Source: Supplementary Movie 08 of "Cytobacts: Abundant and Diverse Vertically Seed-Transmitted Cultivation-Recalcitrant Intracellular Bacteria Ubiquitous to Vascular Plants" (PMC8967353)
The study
The authors survey over 100 genera of vascular plants by live bright-field microscopy to ask whether bacteria are present in shoot tissues and where they lie. They also use plating and DNA sequencing on selected plants.

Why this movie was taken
It is one example from the survey, listed as petiole of Phaseolus vulgaris (French bean). Tender tissue was surface-sterilised, cut by hand into sections about 30–50 µm thick, rinsed, and mounted in filtered sterile water or very dilute safranin (which one is not stated for this movie). It was filmed at 1000× under oil immersion, in colour. There is no fluorescent or bacteria-specific marker. Single panel; the printed clock runs from 00:00:00 to 00:00:20, apparently 20 s. No scale bar.

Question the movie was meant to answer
Are small particles visible within or between the cells of this tissue, and do any of them move?

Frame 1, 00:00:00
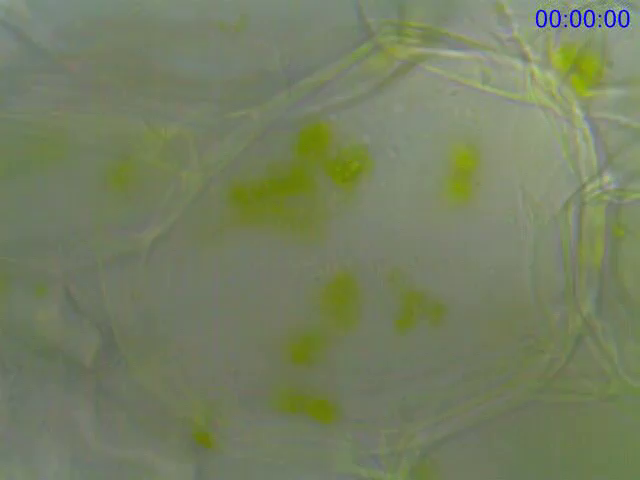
The petiole's ground tissue is built of large, thin-walled parenchyma cells, and one nearly fills this view, its polygonal outline set by walls shared with its neighbours. In an intact cell of this type, a central vacuole takes up most of the volume and presses a thin layer of cytoplasm against the wall. That layer carries the nucleus, mitochondria and chloroplasts, and actin–myosin streaming can move organelles along it. Here chlorophyll's own absorption reveals chloroplasts, single and in small clusters. Most are blurred, so they probably lie in cytoplasm above or below the focal plane; one shows fine internal grains, perhaps grana or starch. The doubled walls at the cell's edge and corners may enclose narrow air or fluid spaces, but overlapping walls at different depths would look similar.

A few faint specks lie in the clear interior, near the limit of visibility. They could be bacteria, mitochondria or other small organelles, or debris released by cutting; without a specific marker, appearance cannot decide. The experiment asks whether such particles move: jitter would fit Brownian motion, shared drift would fit streaming or fluid flow, and independent directed runs would better suggest swimming. The chloroplasts keep their pigment and compact shape, but one frame cannot show whether this cell is intact or alive.

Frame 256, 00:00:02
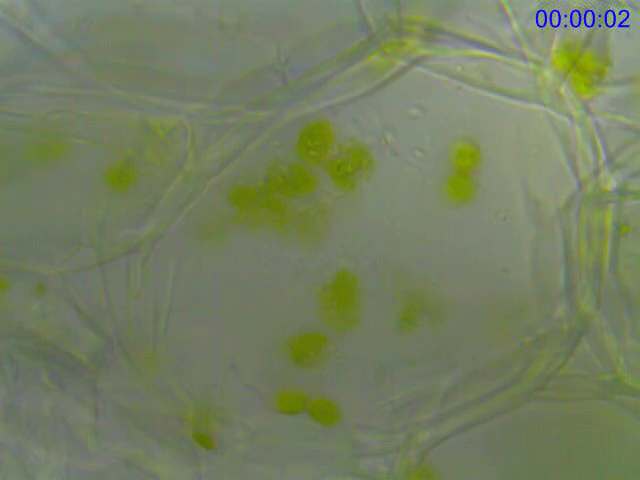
The chloroplasts hold their places over these two and a half seconds, so this cell shows no streaming strong enough to carry them. Chloroplasts can stay anchored while smaller organelles move, so this does not show that the cell is dead. The focal plane shifts in depth: most chloroplasts sharpen into rounded discs, several with internal grains (grana or small starch granules), while the small cluster at lower right blurs. The chloroplasts therefore sit at different depths, as expected if they lie in a thin cytoplasmic layer around a vacuole.

Small particles already move independently of them. During the first second a bright speck beside the upper chloroplast group wanders roughly a third of a chloroplast's width and then turns partly back, while the chloroplasts stay put, which fits Brownian jitter better than a directed run. Several pale, oval bodies, far smaller than a chloroplast, then become clear there and under the upper wall. One short rod comes into view, steepens and shrinks to a compact dot, as it would on tipping end-on, although moving focus could also shorten it. Their size fits either mitochondria or bacteria, and no swimming is seen.

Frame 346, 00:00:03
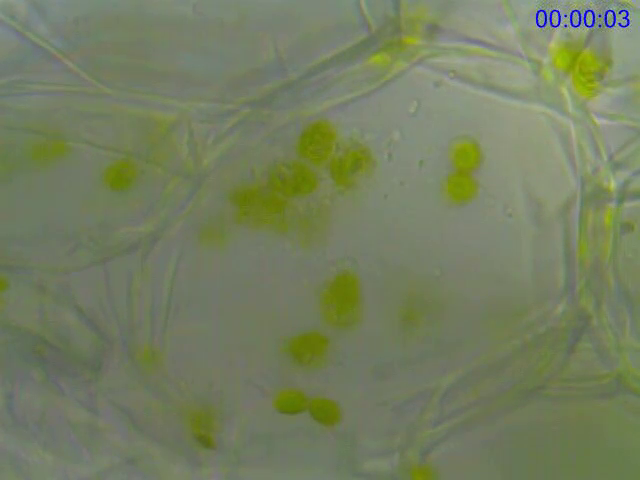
Small particles keep moving independently of the cell's organelles, and turning is now clear. Under the upper wall, one pale rod lies nearly level and then swings to a steep tilt in about a fifth of a second, with only a slight shift of its centre. A shorter rod between the upper chloroplast group and the right-hand chloroplast pair also turns, from level to nearly upright, and specks under the upper wall change their spacing, while the chloroplasts hold still. This strengthens the case for Brownian motion: focus still drifts, but refocusing alone would not readily turn an elongated body that stays visible.

Such turning suggests the bodies are loosely held in a thin fluid, perhaps vacuolar sap, or mounting water if the cell was cut open. Thermal collisions can rotate something this small that quickly. Neighbouring particles share no common drift, which argues against bulk flow or streaming as the main cause, and none makes a sustained run that would indicate swimming. A non-swimming bacterium or a released mitochondrion would look alike here, so the motion does not identify them.

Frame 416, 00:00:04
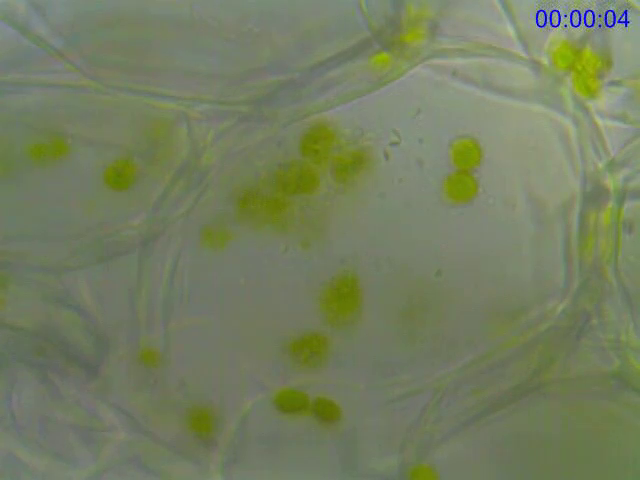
The small bodies keep jostling in place without travelling, which still favours Brownian motion over swimming. Beside the upper chloroplast group, a round pale body abruptly becomes a nearly upright rod, as if an end-on rod had tipped into view, though a focus step could contribute. A shorter dark rod below it changes tilt but stays in the same small neighbourhood, and a nearby speck wavers back and forth with no lasting direction. The paired chloroplasts hold their positions, so neither streaming nor bulk flow is carrying the cell's contents along.

Pale and dark bodies are present at the same time, and some fade and return in the open interior as focus shifts. This suggests colourless, refractile bodies lying at different depths rather than pigment or newly taken-up stain. Several look like short rods. One appears bent or two-part late in the interval, but a separate level piece has come in beside the upright rod, so this is probably two particles overlapping by chance. Rod shape fits bacteria, but plant mitochondria can be rod-shaped too, so identity remains open.

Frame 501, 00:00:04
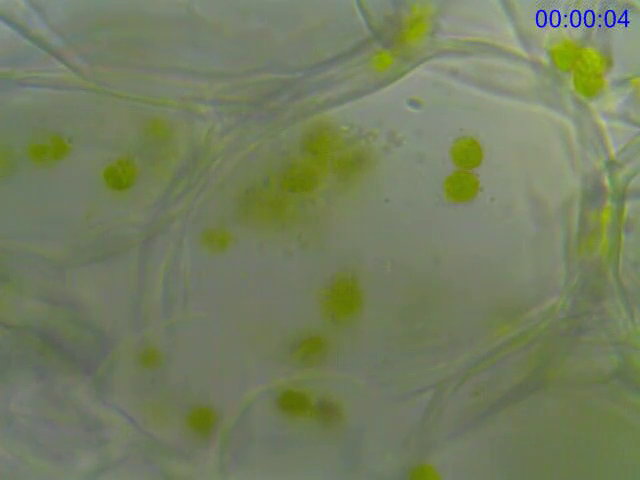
The small bodies keep turning and jostling in place, so the fluid around them remains loose enough for Brownian motion, and nothing yet shows swimming. Under the upper wall, a short rod holds a tilted position, rounds up as if tipping end-on, and then lies nearly level within this second, its centre barely shifting. It also ends as a broader, dark oval with a pale rim. The focal plane is moving, so that swelling and darkening is probably a refractile body passing through focus rather than growth, though tipping in depth could add to it.

The upper chloroplast group and one of the lower pair blur while the right-hand pair stays sharp, all without sideways travel, so the chloroplasts remain stationary at separate depths. The rods beside the upper group separate into a few rounded, blurred bodies, and a speck left of the right-hand pair greys out; both changes probably reflect focus. Another dark speck lower in the open interior is still visible at the end. Tiny dots are visible at the margins of the right-hand pair; they could be mitochondria in the same cytoplasm or free particles touching it, bacteria included.

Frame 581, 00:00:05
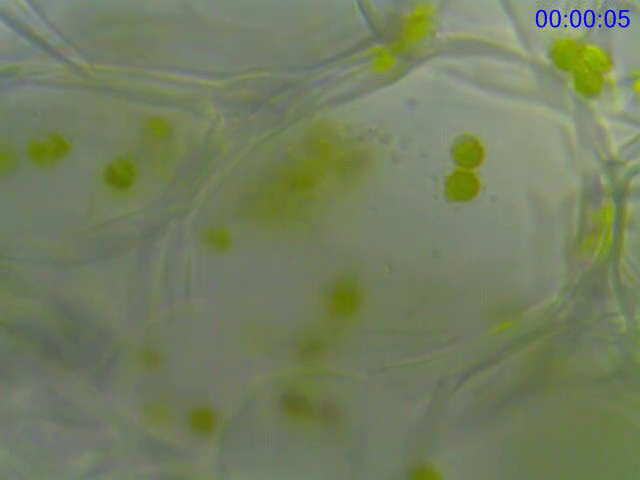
The small bodies stay loosely suspended and keep jostling within their own neighbourhoods. Beside the upper chloroplast group, one oval body shows further turning: it lies nearly level, then swings to a tilt of about fifty degrees in roughly a third of a second before blurring into a loose row of rounded grey dots. It stays elongated throughout the swing, which fits Brownian rotation better than refocusing. Its final rounding is weaker evidence, because the body under the upper wall fades to a smudge with little sideways travel over the same moments, as expected when focus moves away. No particle makes a swimming run. New specks in the open interior probably came into focus, so particles seem to lie at several depths.

The right-hand chloroplast pair stays in contact and in place while others blur, so streaming still carries none of them. Along the lower right wall, a narrow chlorophyll-bearing body sharpens, probably a chloroplast seen edge-on in thin peripheral cytoplasm, though it could belong to the neighbouring cell. Such flattening against a wall fits the vacuole-and-thin-cytoplasm layout but does not show that this cell is still intact.

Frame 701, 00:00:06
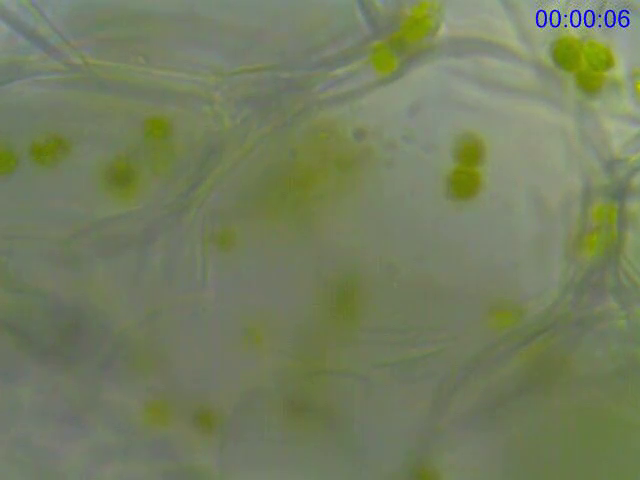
The small bodies remain suspended and jostle within the same neighbourhoods, with no sustained run to suggest swimming. Beside the upper chloroplast group, the loose row of dots gives way to one darker, rounder particle with fainter companions. The body under the upper wall darkens, then pales into a tilted smudge while staying nearly in place. Brownian turning could contribute, but focus is moving through the section, so these changes in shape and tone are weak evidence for it.

The chloroplasts still show no streaming. The touching pair stays together, its upper member blurring before the lower, so even neighbours sit at slightly different depths. At the right-hand wall, rounded chloroplasts become clearer, probably in peripheral cytoplasm, though which cell owns them is uncertain. The narrow body by the lower right wall now looks like a broader oval, which weakens my earlier edge-on reading: it may have been only part of an ordinary chloroplast in focus.

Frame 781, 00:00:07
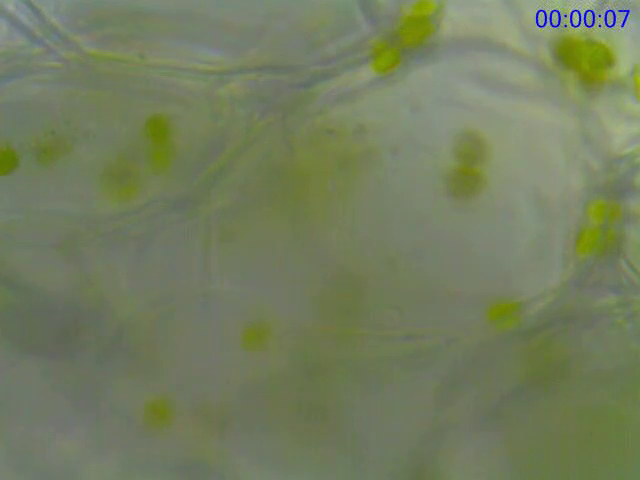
The chloroplasts still show no streaming, and the advancing focus now reveals more of how they are arranged. The touching pair fades without sideways travel, while those at the right-hand wall resolve into a tight cluster of about four. That fits chloroplasts lying in peripheral cytoplasm where cells meet, although the owning cell remains unclear. The body by the lower right wall sharpens into a rounded, possibly two-lobed chloroplast, further weakening my edge-on reading. Two overlapping chloroplasts or one constricted for division could both look two-lobed.

Beside the upper chloroplast group, the dark, round particle holds its place for most of the interval, then lengthens into a nearly upright oval before fading. A rod tipping from end-on would do this, and so would a change of focus. Its fainter companions stay local, and no particle makes a swimming run. Tiny specks also appear around a chloroplast in the left-hand neighbouring cell, so such particles are not confined to one cell. They could be mitochondria, bacteria or cutting debris; their brief visibility reveals neither identity nor motion.

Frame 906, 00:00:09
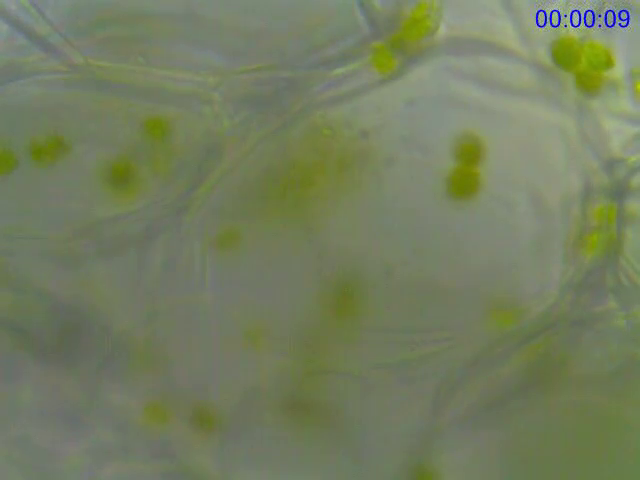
The chloroplasts remain anchored, and a reversal of focus now makes that clearer. The touching pair fades almost completely, then returns in the same place and still in contact, so its fading was a change of focal depth rather than departure. As it returns, the cluster at the right-hand wall and the body by the lower right wall blur, placing them at a different depth. That body passed through sharper focus as a single smooth oval, so my two-lobed, possibly dividing reading now looks unlikely. At the upper right corner, three rounded chloroplasts separate clearly, crowded where cells meet.

Specks around the left neighbour's chloroplast are visible while it is faint and vanish as it sharpens into a small cluster, so they probably lie at another depth rather than on its surface. A few specks persist beside the upper chloroplast group, staying local. Brownian jostling remains plausible, but this focus sweep adds little evidence for it, and no particle swims through the cell.

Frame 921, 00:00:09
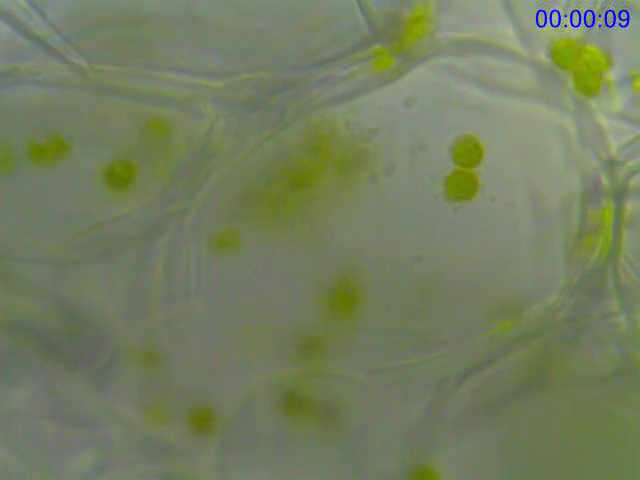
Focus returns to the depth of the touching chloroplast pair, and small particles reappear with it in familiar places: under the upper wall, beside the upper chloroplast group, at the pair's lower margin and in the open interior. The pair sharpens into two discs with a distinct boundary, still in place, so streaming still carries neither. Similar particles were visible here about four seconds ago, though individuals cannot be matched across the blur. Their return suggests that many lie near the pair's depth, perhaps close to the peripheral cytoplasm rather than spread through vacuolar sap, but focus selects what can be seen.

The speck under the upper wall barely shifts while visible, and the others come into view too briefly to separate jitter from refocusing. None swims. Along the right and lower right walls, chloroplasts narrow into slivers as they leave focus. The one by the lower right wall was a full disc when sharp, so its sliver is probably the blurred edge of an ordinary disc, its light bent by the wall, rather than a chloroplast lying edge-on.

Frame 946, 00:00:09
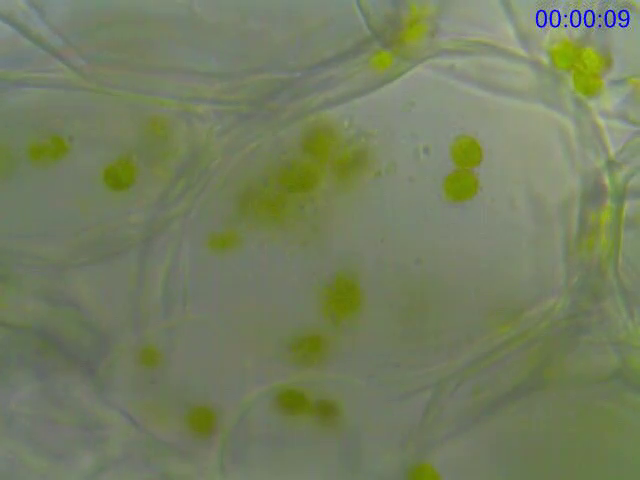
The small particles remain suspended and local, but they do not all behave alike, and none swims during this fraction of a second. One speck in the open interior keeps almost the same place throughout, so it may rest on a membrane or cytoplasmic strand, or the interval may be too short for much Brownian displacement. Around the touching chloroplast pair, dots show at the lower margin, then beside the lower disc, with one briefly just clear of it. That fits free particles jostling near its surface, but refocusing could reveal different ones.

The particles near the upper chloroplast group become pale and dark-edged as the group resolves into separate chloroplasts, probably a focus effect on refractile bodies. The pair stays sharp and touching, and streaming still carries no chloroplasts. A curved boundary now sharpens around the two lower chloroplasts; if it is a wall, they may belong to an adjoining cell rather than the large central one.

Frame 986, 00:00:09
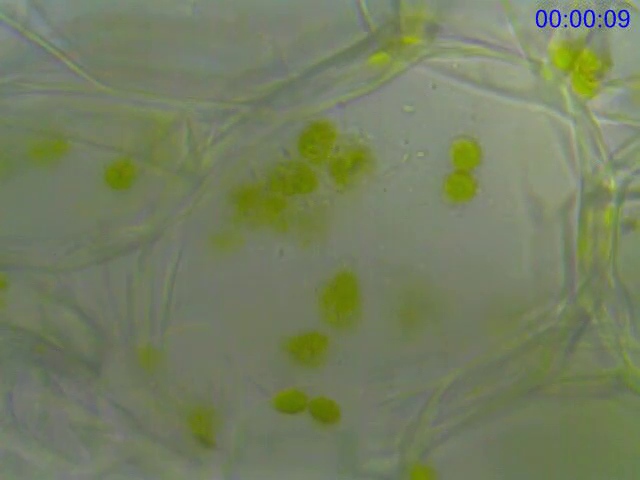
The small bodies are still loosely suspended, and one now gives better evidence of turning. Between the upper chloroplast group and the touching pair, a short rod stands nearly upright, tilts, then lies almost level within this fraction of a second, its centre shifting little. It stays visible throughout, so Brownian rotation probably contributes, although its change from dark to pale reflects moving focus. A pale oval body comes into view nearby, under the upper wall, and then barely moves. Specks just off the pair's lower disc also stay local before fading. None swims, and neither a bacterium nor a mitochondrion is excluded.

The chloroplasts remain unstreamed. The two lower ones sharpen into smooth ovals almost touching, while the upper group shows internal grains. The curved boundary around the lower two is still clear when they first become sharp and fades only later, so it lies at a similar or slightly different depth; whether they belong to an adjoining cell stays open.

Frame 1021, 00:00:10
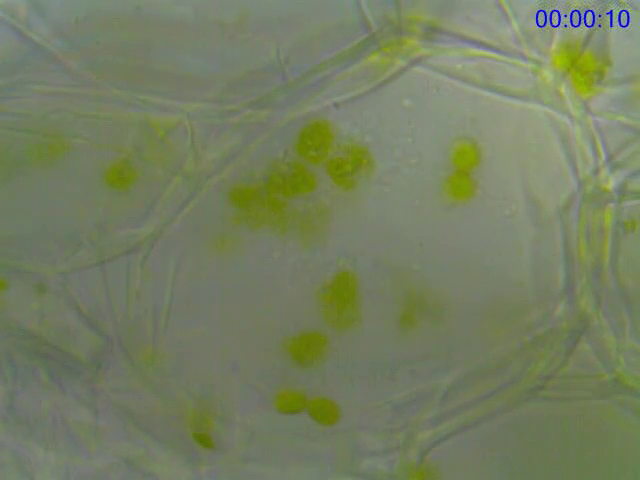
The suspended particles stay local again, and they now appear on the far side of the touching chloroplast pair, in the open interior toward the right-hand wall. Pale dots come into view there and keep nearly the same place, so they were probably brought in by refocusing rather than by travel. The particles are therefore not confined to the neighbourhood of the chloroplast groups, though whether they lie in vacuolar sap, cytoplasm or mounting water stays open.

The oval body under the upper wall also holds its position while rounding and paling. The rod that turned in the last interval fades among pale grains, so rotation cannot be followed further. No particle swims, and small Brownian shifts are hard to separate from defocus here.

The chloroplasts remain unstreamed. The pair softens in place, while a previously blurred patch right of the lower chloroplasts begins to resolve into probably two or more chloroplasts, adding another depth to their arrangement.

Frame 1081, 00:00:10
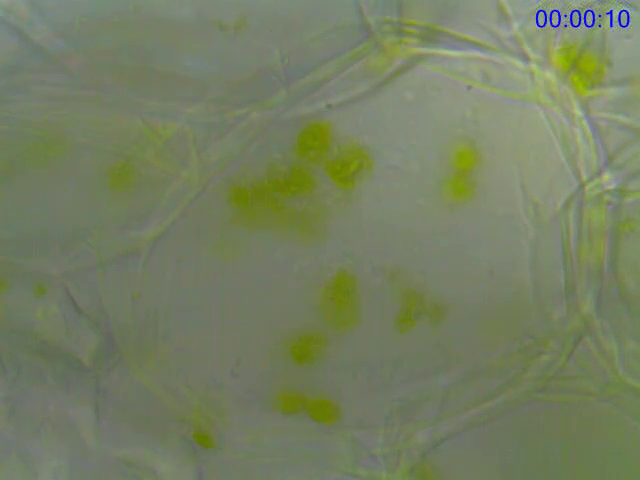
The small particles stay suspended and local as the focus moves deeper or shallower through the cell, and one gives modest new evidence of free movement. Just inside the upper right wall, a speck turns from pale to dark, then shifts a short way toward the wall, by much less than a chloroplast's width, while the chloroplast pair holds still. Brownian displacement fits this small step, though refocusing on a refractile body could shift its apparent position. Dark specks also appear in the interior nearer the lower and right-hand walls, so particles occupy more of the cell than earlier views showed. None swims, and their identity remains open.

The chloroplasts still show no streaming. The patch right of the lower chloroplasts resolves into at least two bodies and a fainter third, while the pair and the left neighbour's chloroplast blur. The right-hand wall junction changes outline too, as expected where walls from several cells slope and overlap through the section.

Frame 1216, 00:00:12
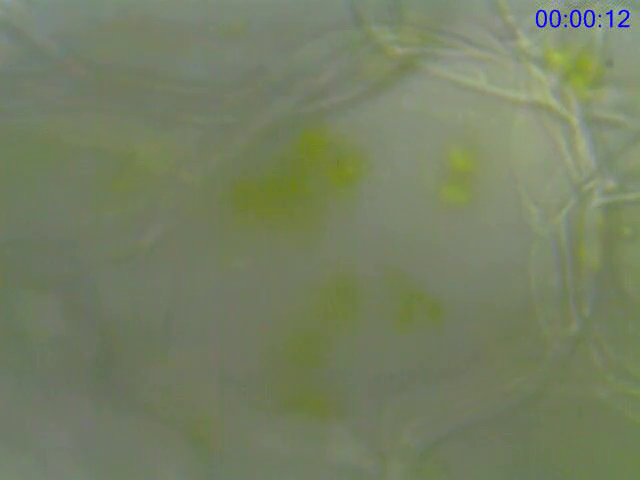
The small particles stay local again, and one in the open interior toward the right-hand wall can be followed for about a second. It turns from dark to pale while creeping in small steps, diagonally toward that wall and the cell's lower side, covering roughly a third of a chloroplast's width before it is lost, while the touching chloroplast pair holds its place. Brownian wandering fits, as would a slow local drift; refocusing explains the change of tone and perhaps some of the shift. Swimming is not indicated, since the creep is slow and short. Pale dots above the pair come and go too briefly to follow, and a dark speck appears beside the corner chloroplasts, outside the large cell.

The chloroplasts remain unstreamed, dimming in place as focus leaves them. The patch right of the lower chloroplasts passes through a clearer, roughly three-lobed view, supporting a small cluster. The left walls vanish while the right-hand walls stay distinct, so the cell's boundaries probably slope through the section. A narrow chlorophyll-bearing strip along the right wall is probably a chloroplast pressed edge-on in a neighbouring cell.

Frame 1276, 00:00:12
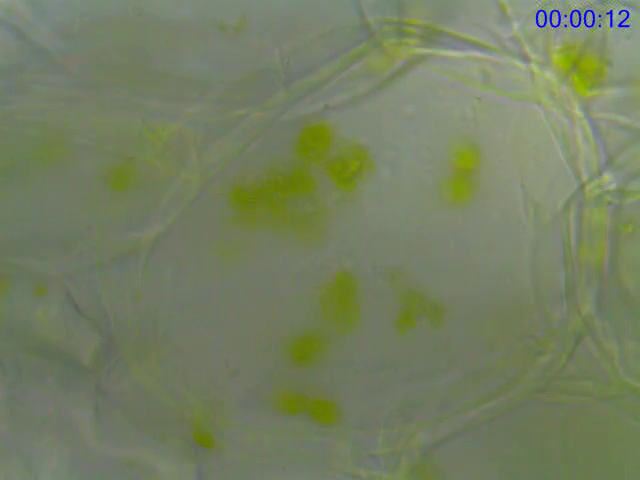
The chloroplasts keep their arrangement through another loss and return of focus, so streaming still carries none of them. For most of this interval they stay blurred. Then the three-lobed patch beside the lower chloroplasts sharpens first and softens again as the lower column and upper group become clearer, so these groups lie at different depths. The left-hand walls also return while the right-hand walls stay visible, which supports boundaries sloping through the section.

The dark speck beside the corner chloroplasts, outside the large cell, holds its place through the blurred phase and then fades as focus changes. It may be attached to a wall or membrane, though this is too brief to exclude weak Brownian motion. As focus returns, pale bodies reappear near the upper chloroplast group, and tiny specks show just under the upper wall. They are visible too briefly to follow, so they add no evidence for swimming and do not settle whether they are bacteria, organelles or debris.

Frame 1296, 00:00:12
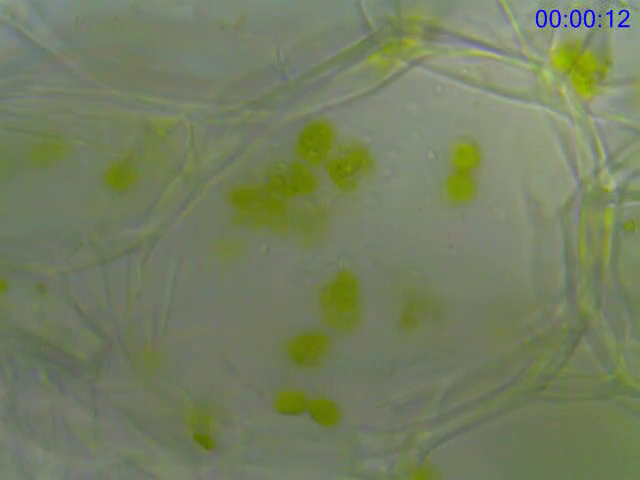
The small particles stay suspended and local, and the returning focus shows several at once around the touching chloroplast pair. Pale, ringed bodies appear to the left of the pair and under the upper wall, while a speck in the open interior below is dark. Since focus flips these refractile bodies between dark and pale, the mixture probably means they lie at slightly different depths, though size or composition could also matter. Each barely shifts once visible. So brief a view cannot tell weak Brownian motion from attachment, and it shows no swimming. A separate dark speck just under the upper wall stays nearly in place, then fades as focus changes.

The chloroplasts remain unstreamed: the pair and the lowest two sharpen into separate discs where they were, while the three-lobed cluster blurs. Beyond the right-hand wall, the chlorophyll-bearing strip now looks like two parallel slivers, perhaps chloroplasts pressed edge-on against facing walls of a narrow cell, though wall refraction could split one image.

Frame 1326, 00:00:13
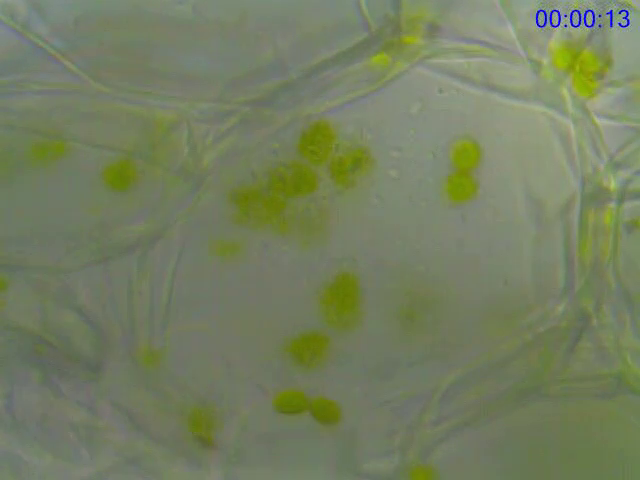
The small particles stay suspended and local, and none swims. The pale body to the left of the touching chloroplast pair can be followed for most of this interval: it brightens from a faint ring into a compact oval and shifts only slightly before fading. Weak Brownian motion or loose attachment would fit, and its change of form is probably focal. A speck under the upper wall turns from pale to dark near one place as a second dark dot appears beside it, while the speck below the pair dims nearly in place. Two pale bodies become clear near the upper chloroplast group, too late to follow.

The chloroplasts remain unstreamed: the pair gains crisper margins in place as the three-lobed cluster fades further. At the upper wall junction, a diffuse patch of chlorophyll resolves into two small, flattened bodies, probably chloroplasts pressed into the corner where cells meet, although which cell owns them is unclear.

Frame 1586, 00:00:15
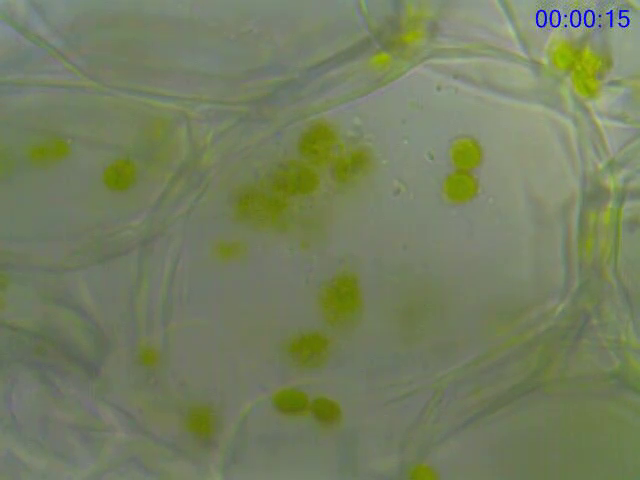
The small bodies are turning freely in loose fluid, and this is some of the clearest evidence so far because the touching chloroplast pair stays in focus for most of the interval. Under the upper wall, a rod first stands steeply tilted, then lies almost level, its centre barely shifting. A longer rod, between the upper chloroplast group and the pair, tips from oblique to level and back. Near the end a smaller dark body that had been separate comes alongside it, so the bent, two-part shape they form is two particles close together or overlapping, not one curved body. Brownian rotation fits these reversals better than refocusing. A short dark body close to the pair's left side also changes tilt, while dots below the pair and a speck under the upper wall stay local; none swims. Rod shape and turning fit non-swimming bacteria or released mitochondria equally.

The chloroplasts remain unstreamed. The curved boundary returns beside the lowest two while they stay fairly sharp, so their owning cell is still uncertain.

